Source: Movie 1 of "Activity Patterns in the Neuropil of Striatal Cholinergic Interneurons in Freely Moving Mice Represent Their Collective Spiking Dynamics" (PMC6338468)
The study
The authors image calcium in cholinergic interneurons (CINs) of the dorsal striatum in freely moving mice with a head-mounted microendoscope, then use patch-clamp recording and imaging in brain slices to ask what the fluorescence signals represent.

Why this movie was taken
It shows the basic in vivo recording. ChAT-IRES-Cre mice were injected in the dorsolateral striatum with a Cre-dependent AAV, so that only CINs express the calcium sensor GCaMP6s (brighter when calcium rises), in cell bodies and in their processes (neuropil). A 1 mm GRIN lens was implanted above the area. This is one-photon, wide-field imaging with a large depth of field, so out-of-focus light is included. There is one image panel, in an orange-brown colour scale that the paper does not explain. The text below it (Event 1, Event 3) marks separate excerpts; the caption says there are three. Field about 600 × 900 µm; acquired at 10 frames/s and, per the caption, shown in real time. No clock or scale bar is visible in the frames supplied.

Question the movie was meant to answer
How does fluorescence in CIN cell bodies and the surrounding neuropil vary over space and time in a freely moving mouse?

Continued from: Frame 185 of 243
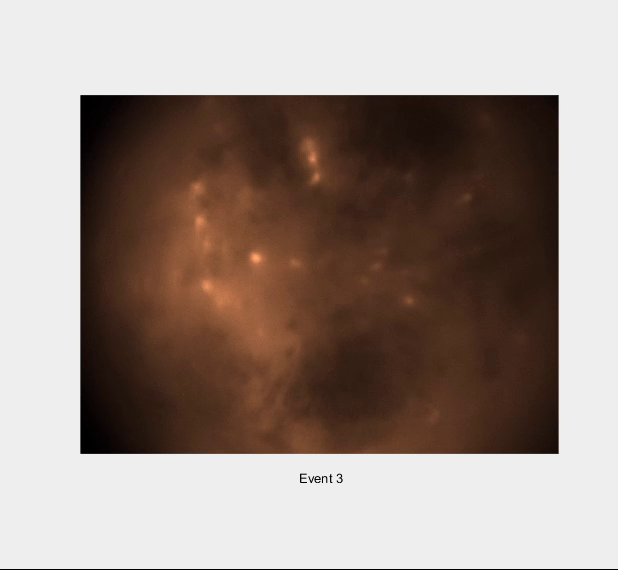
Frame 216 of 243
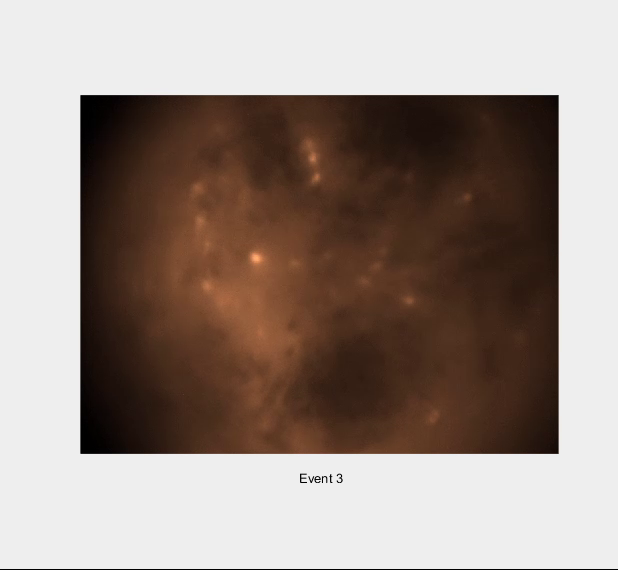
The third CIN burst peaks at different times in different parts of the neuropil. Calcium below and beside the bright soma tops out within about 0.3 s, stays high until nearly a second, then falls gradually. In the upper and far-side neuropil it goes on rising and peaks about a second later, so the signal is not one uniform pulse. Different groups of CINs, or of their processes, probably fire in overlapping succession, although out-of-focus light blurs the boundary.

Within half a second, a faint new spot appears beyond the small soma, and a soma far down the far side brightens. This is probably the cell that fired late in Event 2. Here it rises before the far-side neuropil has peaked and loses about half of its gain by the end, so it does not clearly outlast the regional signal this time. Another far-side soma keeps a modest gain. The outer-haze somata recruited in quick succession lose a quarter to a third of their contrast, and the small soma fades too.

The bright soma is level while the upper chain dims by up to a fifth, which argues against uniform bleaching or defocus. The slow fall resembles the earlier events and fits reduced or desynchronised firing; it does not establish a pause.

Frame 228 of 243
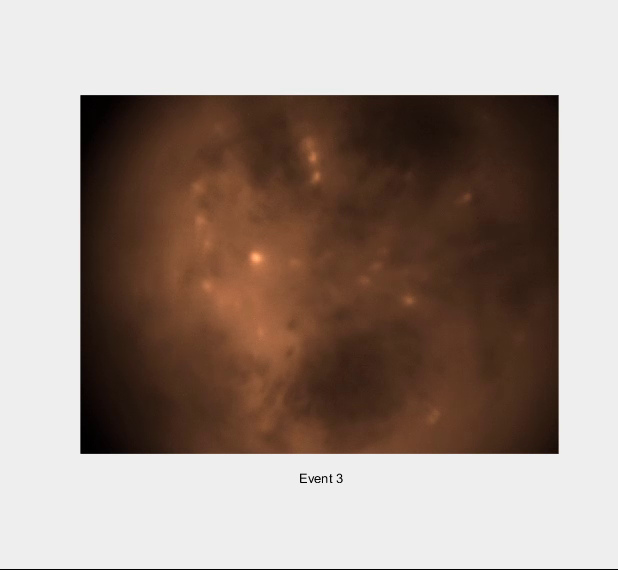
The shared CIN signal stops falling and turns upward again across the whole field, without a clear new cell body. Most of the first gain comes within about 0.4 s; the haze then holds, and climbs again in the last few tenths of a second. By the end it has risen by about a tenth below and beside the bright soma and by 12–18% in the upper outer haze and out to the far rim. The outer-haze somata meanwhile lose a little contrast, and the far-side cell active earlier in this event, the small soma and the upper chain gain nothing beyond the haze.

A broad rise with flat or fading somata fits another round of partly synchronous spiking, summed from overlapping processes and out-of-focus CINs while recently active cells clear their calcium. Brighter haze can hide some somatic contrast, but not a distinct new cell. The round is not clearly weaker than the first: the haze over the whole field is already slightly above its earlier maximum in this excerpt, although the region below the bright soma is not. The uneven gains argue against a change in illumination.

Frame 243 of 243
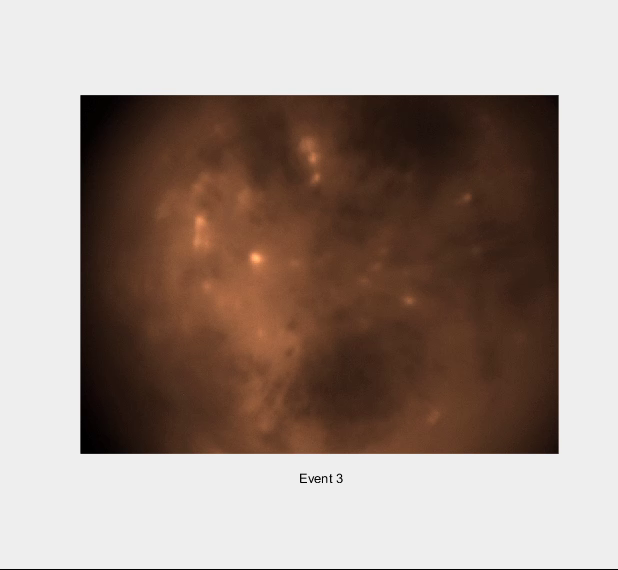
The second neuropil rise reaches the highest field-wide level of this excerpt, and as it begins to fall a few CINs start a fresh, local round of firing. Calcium keeps climbing for about 0.7 s, most in the upper and outer haze, where a soma above the bright one regains contrast. It then slips back by 5–10% through the outer haze and below the bright soma, while the far rim holds. In the last 0.3 s two neighbouring outer-haze somata flare together, along with the strip between them, perhaps a proximal dendrite. The upper one was active earlier in this event; the lower appears to be the cell that opened Event 2, silent in this excerpt until now. The top of the upper chain and diffuse patches on either side of the outer cells gain too.

The falling haze cannot supply these gains. Renewed spiking in a small group, perhaps through a shared input, is more likely. The bright soma gains slightly and the far-side cells change little. Across the three events, neuropil calcium follows a regional sum, while individual somata join, drop out and return on their own schedules. The movie ends before this round resolves, and fluorescence alone cannot show which spikes or inputs caused it.

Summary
Striatal cholinergic interneurons (CINs) fire autonomously, and other work shows that their population can burst in synchrony, for example at movement transitions (PMC6457892). Here GCaMP6s reports calcium in sparse somata and in a haze that sums their processes and out-of-focus cells.

In Event 1 (0–8.0 s), neuropil calcium rose across the field from about 1.7 s, most of a second before any soma clearly stood out. Individual cells then joined, and the haze stayed high for about a second before slowly declining. Event 2 (8.1–16.1 s) began dim. At about 9.4 s one soma and the haze rose together, other cells followed in staggered order, the haze peaked near 12 s, and a small new rise began at 15.6 s. Event 3 (16.2–24.2 s) started rising at about 16.8 s. Neuropil below the bright soma peaked near 19 s and the upper and far-side neuropil about a second later. A second rise from 21.6 s reached the excerpt's highest field-wide level near 23.3 s. Two outer somata flared in the last 0.3 s as the haze fell.

A common drive to many CINs probably explains these bursts, but the order of recruitment changes between events. The decays do not establish firing pauses.

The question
The movie answers it partly. Neuropil fluorescence varies broadly, smoothly and over seconds, in every part of the field but by different amounts and with regional peaks up to a second apart (frames 18–56, 95–125, 169–205 and 217–235). Somata appear selectively and at different times, and some disagree with the haze: a far-side cell brightens while the haze falls (frames 123–136), the haze rises with no new soma (217–228), and outer somata flare as it declines (240–243). This fits neuropil as a regional sum of many CINs.

Proof is lacking, because out-of-focus light mixes the two signals, spikes were not recorded, compression hides detail in the first 1.7 s, and three selected excerpts show neither behaviour nor how common such events are.

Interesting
1. The same cells change their place in the order. The neighbour that led the visible somata in Event 1 joined about a second after the opener in Event 2 and in mid-sequence in Event 3; Event 2's opener stayed silent in Event 3 until its last 0.3 s. Fixed differences in excitability cannot by themselves explain this; different inputs or recent firing history might. I am fairly sure of the identities, less of the cause. Many more events would show whether any order repeats.

2. The far-side cell outlasts the neuropil in Event 2 but not clearly in Event 3. It may receive a delayed input, keep spiking longer or clear calcium slowly. My confidence in the Event 2 persistence is moderate, and low about its cause. Recording spikes with calcium in slices could separate firing from clearance.

3. The neuropil leads the visible somata in Event 1 but not in Event 2. A second movie of this study likewise shows the haze around one soma rising a few tenths of a second before the soma itself. Unseen cells firing first or fast-loading thin processes could explain this. My confidence is moderate for the lead in Event 1 and low for the mechanism. Faster imaging of processes and somata separately, while silencing thalamic or cortical inputs, would test it.

